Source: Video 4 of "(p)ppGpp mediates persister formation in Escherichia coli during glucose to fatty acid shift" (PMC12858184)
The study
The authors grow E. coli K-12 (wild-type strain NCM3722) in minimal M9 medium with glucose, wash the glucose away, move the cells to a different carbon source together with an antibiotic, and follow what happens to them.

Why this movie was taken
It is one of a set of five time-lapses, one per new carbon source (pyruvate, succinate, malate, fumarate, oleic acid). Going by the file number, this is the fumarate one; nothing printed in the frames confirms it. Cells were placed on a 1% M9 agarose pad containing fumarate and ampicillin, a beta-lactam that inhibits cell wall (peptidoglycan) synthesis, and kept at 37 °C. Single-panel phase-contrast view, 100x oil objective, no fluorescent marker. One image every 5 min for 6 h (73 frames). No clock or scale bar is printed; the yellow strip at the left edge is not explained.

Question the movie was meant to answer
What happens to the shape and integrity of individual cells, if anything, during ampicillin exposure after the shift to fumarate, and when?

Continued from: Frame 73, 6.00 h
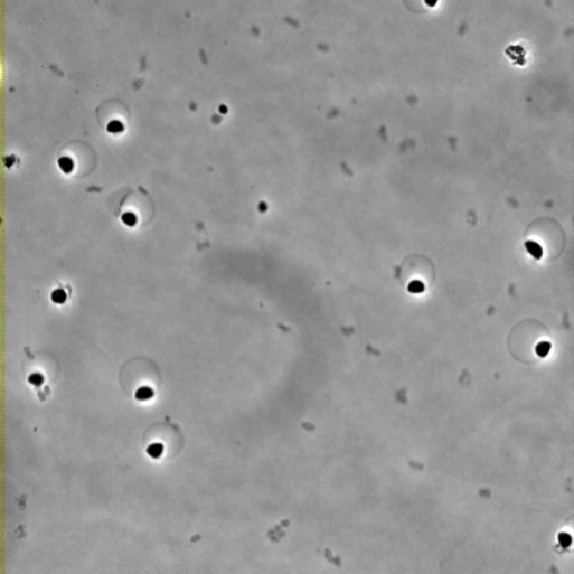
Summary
Ampicillin blocks peptidoglycan cross-linking, so *E. coli* that keep cutting and rebuilding wall open gaps through which turgor pushes membrane. At 0.00 h most cells were dark, intact rods, but a few already bulged. From 0.08 h cells failed one at a time, often after a bulge near midcell. The remaining rods were meanwhile elongating, by a median of 6% at 0.25 h and 13% at 0.50 h, and they kept the same rate (about 0.24 per hour) to nearly 1.00 h, as failures multiplied. Failure therefore struck a population that was growing slowly throughout, without a visible lag. By 1.58 h only one smooth rod was clear. It began to bulge by 1.67 h and lysed by 3.17 h.

Cells followed two routes: rapid lysis to pale ghosts, or slow membrane escape into wall-deficient bodies. From about 2.33 h many of these held dense cytoplasm beside a swelling, pale compartment, probably periplasm inside ballooned outer membrane. An outside movement, of pad or liquid, displaced many at 3.42 h. Compartments then swelled toward a plateau, cytoplasm rounded, two more cells failed between 5.42 and 5.50 h, and about a dozen dense bodies remained at 6.00 h.

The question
The movie answers the question clearly for shape and visible integrity. Rods elongate, bulge, fold and mostly become ghosts, beginning by 0.08 h, accelerating between 0.58 and 1.00 h, and involving nearly all cells by 1.58–2.33 h. A minority become wall-deficient bodies that still hold dense cytoplasm at 6.00 h. The 0.00, 0.42 and 2.33 h frames show the transition; 3.50 and 6.00 h show persistence.

It answers cause and fate only partly. Without a drug-free or unshifted control, it cannot separate ampicillin from the shift, or show whether early growth used fumarate or reserves from glucose. The companion movies all contain ampicillin too. In the malate one, most rods become ghosts within an hour, but a single rod that never lengthens keeps its shape to 6 h, which fits a link between growth and lysis. Displacement at 3.42 h makes some identities uncertain, and phase contrast cannot establish viability.

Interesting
1. Dense cytoplasm persists beside a balloon-like compartment for hours. This probably reflects an intact inner membrane and an expanded periplasm; I am fairly confident of the structure, but not of survival. Periplasmic and cytoplasmic fluorescent proteins would test the structure, and drug removal with osmotic support would test recovery.

2. Almost every rod lengthens in the first half hour, whereas another study found that only about 0.1% of cells resumed growth after a glucose-to-fumarate shift (PMC4299493). Strain, medium or glucose reserves may differ. Among 42 rods, longer ones tended to fail earlier (rank correlation −0.37), but early growth rate did not predict failure time. This fits damage at late-cycle septa, although the bulge seen near one end is an exception. Confidence is high for the elongation and moderate for the length effect. Labelling FtsZ and new wall (fluorescent D-amino acids), with and without fumarate, would test both.

3. One left-hand body loses its compartment between 3.83 and 3.92 h, yet retains rounded cytoplasm to 6.00 h. Its outer membrane probably ruptured while the inner membrane stayed sealed, so the outer membrane may not be essential for short-term containment. Confidence is moderate, from one cell whose identity was inferred after displacement. Outer-membrane labelling plus propidium iodide would test it.

